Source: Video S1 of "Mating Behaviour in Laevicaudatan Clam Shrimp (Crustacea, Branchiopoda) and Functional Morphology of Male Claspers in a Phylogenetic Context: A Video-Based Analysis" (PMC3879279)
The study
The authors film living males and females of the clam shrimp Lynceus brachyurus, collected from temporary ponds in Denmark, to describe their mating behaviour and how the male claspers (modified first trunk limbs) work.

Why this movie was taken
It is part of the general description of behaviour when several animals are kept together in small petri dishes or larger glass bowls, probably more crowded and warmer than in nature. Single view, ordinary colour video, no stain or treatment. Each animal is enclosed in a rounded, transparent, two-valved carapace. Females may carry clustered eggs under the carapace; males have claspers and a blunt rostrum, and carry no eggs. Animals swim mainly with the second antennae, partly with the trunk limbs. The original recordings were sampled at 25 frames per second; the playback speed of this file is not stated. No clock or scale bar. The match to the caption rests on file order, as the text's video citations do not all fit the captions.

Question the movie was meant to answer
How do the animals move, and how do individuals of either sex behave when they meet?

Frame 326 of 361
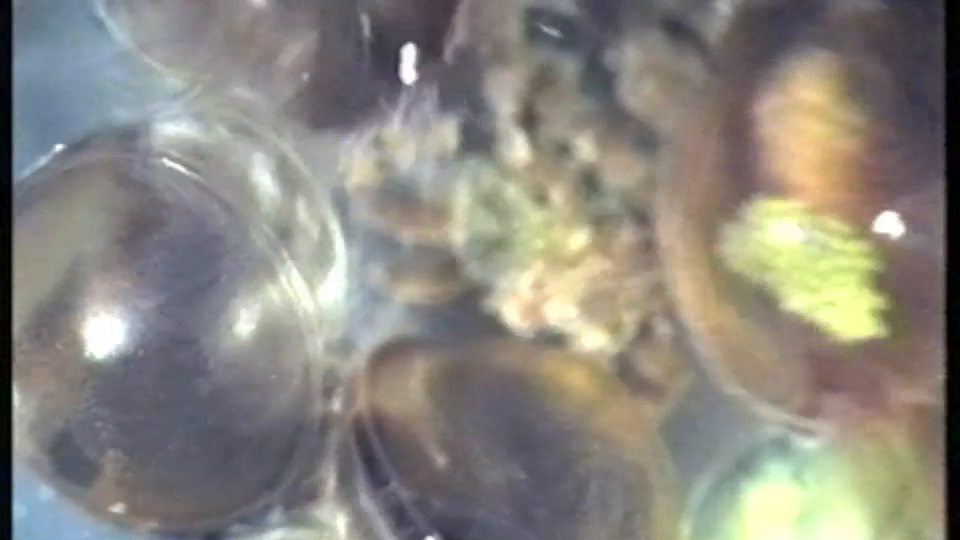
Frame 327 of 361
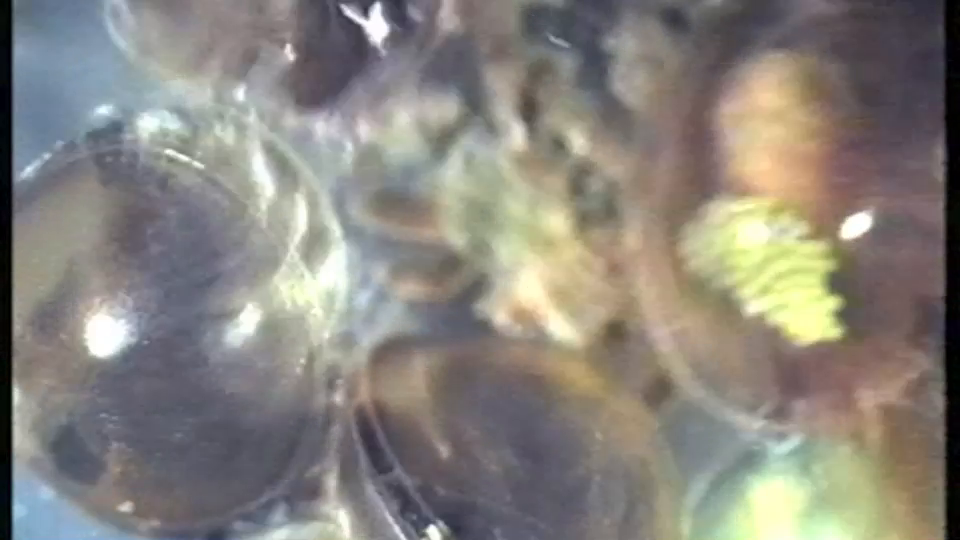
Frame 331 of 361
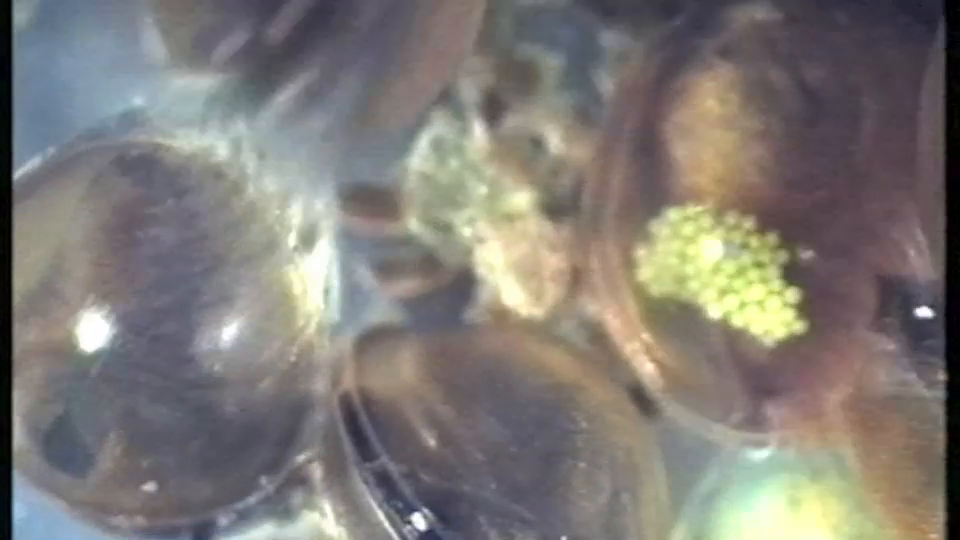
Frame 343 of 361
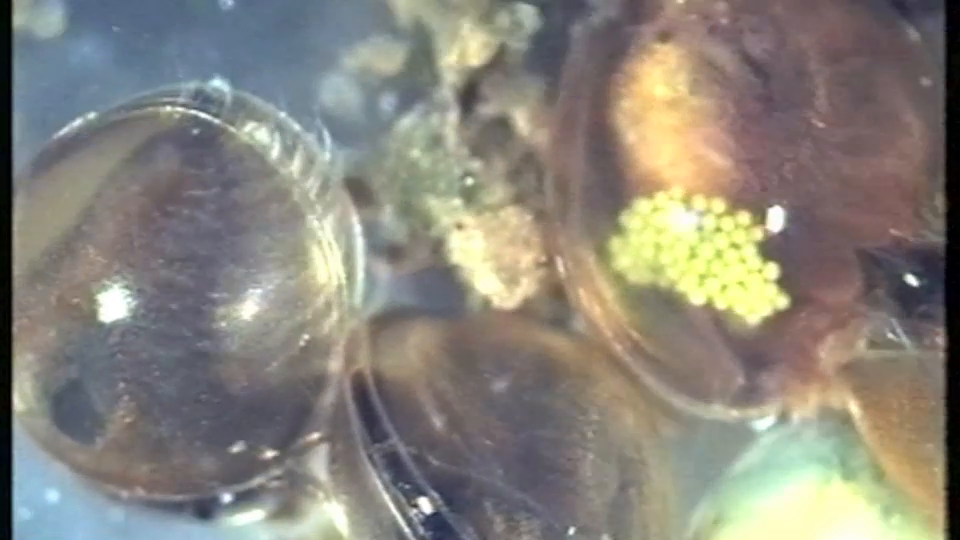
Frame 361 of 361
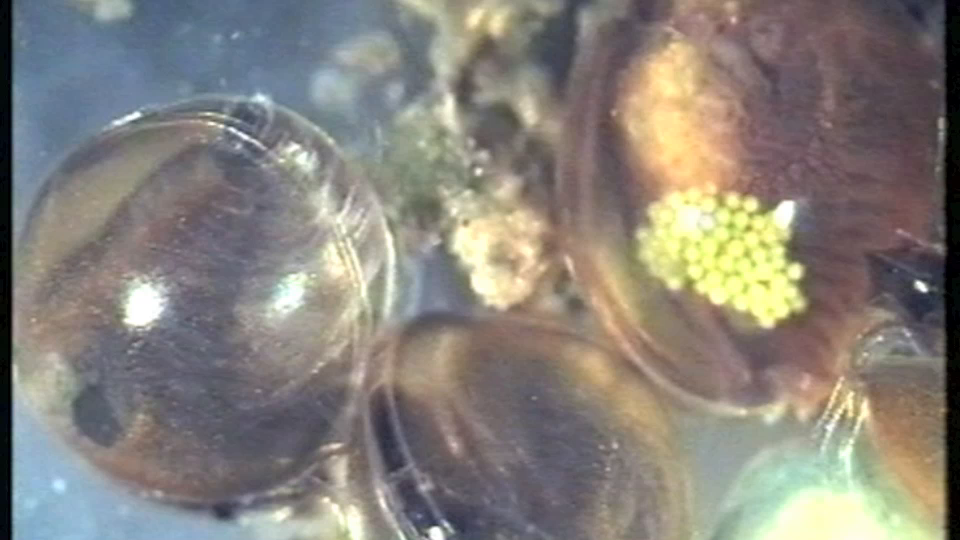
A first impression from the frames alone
The 'neighbour's head' and stroking antenna may belong to the right-hand brooder herself. Seen: in the close-ups at frames 330, 331, 340, 343, 350 and 361 the dark glossy structure stays at almost the same distance and direction from the edge of her clutch while she is carried, stops, drifts and reverses. The curved stalk that gives rise to the bristled bundle lies right beside it. The notes gave both to an orange-brown neighbour that 'closed in' and 'stopped with her'. Inference: a constant offset is simpler if the dark part is her own head coming into view as she moves inward. The sudden carry and the later reversal of drift at the antennal stroke could then be self-propulsion by a brooding female rather than a shove. It would also explain why the supposed owner of the antenna did not travel. Established: the second antennae arise on the head and drive most swimming.

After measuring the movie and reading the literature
Dark head probably belongs to a clasping male
The dark head and stroking antenna beside one egg-carrying clam shrimp are probably not hers but those of a male attached to her shell edge, and in one clear event she was carried off just after that antenna lifted, much as the paper already describes for mating pairs.

Some needed tests could not be run. The claspers are outside the picture, the dark structure is hidden until about frame 327, and the plate could not be tracked reliably before frame 340. Cause rests on one clean event.

The first reader noticed that a dark glossy structure and a curved, bristled stalk keep company with the right-hand egg-carrying female, and proposed that both are hers. The company is real: from frame 328 to 361 the dark structure's motion follows her lowest eggs (r=0.84, against 0.33 and 0.36 for debris and the animal below). But the offset wanders over about 19 by 24 pixels. Motion does not decide the owner. In the calm last stretch stalk and dark part sit more tightly with the orange-brown plate (SD 1.9 and 2.8 px) than with the eggs (5.0 and 5.3 px); in frames 328-340 the order is reversed, with poor plate tracking.

Anatomy carries the argument. The dark part ends in a broad, two-cornered front and lies over her valve, hiding her limb stripes. A female rostrum is long and pointed; a male's is cut off square. It sits at the egg and lamella end of her ventral edge, whereas her head should lie beyond the orange mass. Figure 2A shows nearly the same picture, labelled: a male's dark rostrum on a female's valve near her eggs, his antenna beside it, his orange-brown valve behind. I conclude that, in this one pair, a male is attached to her (about 90%). The grip itself is inferred.

This also fits the sudden carry. The bristles rest beside her clutch for most of frames 54-322 and disappear at 323-324; her eggs have moved 7 px at frame 325, 27 at 326 and 79 at 328, while the animal below stays within about 10 px. So the antenna leads, as the reader suspected, but the swimmer is probably the male. Over frames 54-361 both of the two shifts above 21 px came with the bristles away, but the earlier one is confounded by a passing animal, and five smaller shifts show no consistent link. Movie S2 shows a joined couple shifting and turning; antenna timing was not tested there.

The paper states the behaviour plainly: the male rests rostrum and antennae on her carapace, and at times lifts the antennae and swims, 'pushing the female in front of him'. Eight of its eleven figures were opened; none plots this timing.

The self-propelled brooding female is therefore unlikely (about 5-6%). What remains is one timed example of behaviour already described. The useful correction is that the 'neighbour' is most likely an attached mate.

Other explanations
1. Her own head and antenna (first reader): about 6%. For: r=0.84 with the eggs; better fit to eggs than to plate in 328-340; beat before displacement. Against: the female rostrum is long and pointed (Fig. 1G; text), this end is two-cornered; it overlies her valve and limb rows at the egg/lamella end of the ventral edge, while her head should lie beyond the orange mass; in 340-361 stalk and dark part fit the plate better than the eggs.
2. An unattached neighbour, of either sex, that shoves her: about 4%. For: displacement is away from its side; no grip is visible. Against: it stays beside her through carry, stop and reversal and the bristles lay by her clutch for most of frames 54-322.
3. Camera pan or current: under 1%. The green animal below stays within about 10 px while her eggs move 93 px by frame 331. For: debris moves about 77 px, but this may be flow from the stroke (inference), and its tracking was lost for some frames.

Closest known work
PMC3879279 (source paper; opened): same species, posture, antennal lift and pushing of the female, in words and Fig. 2A. Left as new: only the timing of 1 clean event (bundle gone at 323-324, carry from 325-326). Three searches found no other openly licensed paper on Laevicaudata pair locomotion; no other paper was opened. PMC5568411 (copepod mate guarding) was seen as an abstract only and is a general parallel.

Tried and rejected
Rigidity as a test of ownership: undecided, because parts that are hers drift by up to 53 px with roll, and because 328-340 and 340-361 point different ways. Plate tracking before 340: failed. Whole-clutch template across 323-327: lost; replaced by lower eggs, orange mass and valve, which agree. Automatic outline of the dark shape: unstable, so shape is by eye. Bundle-absence detector: misses faint streaks at 63-69 and 190-192. The 199-211 shift as a second clean event: rejected because a green animal crosses there.

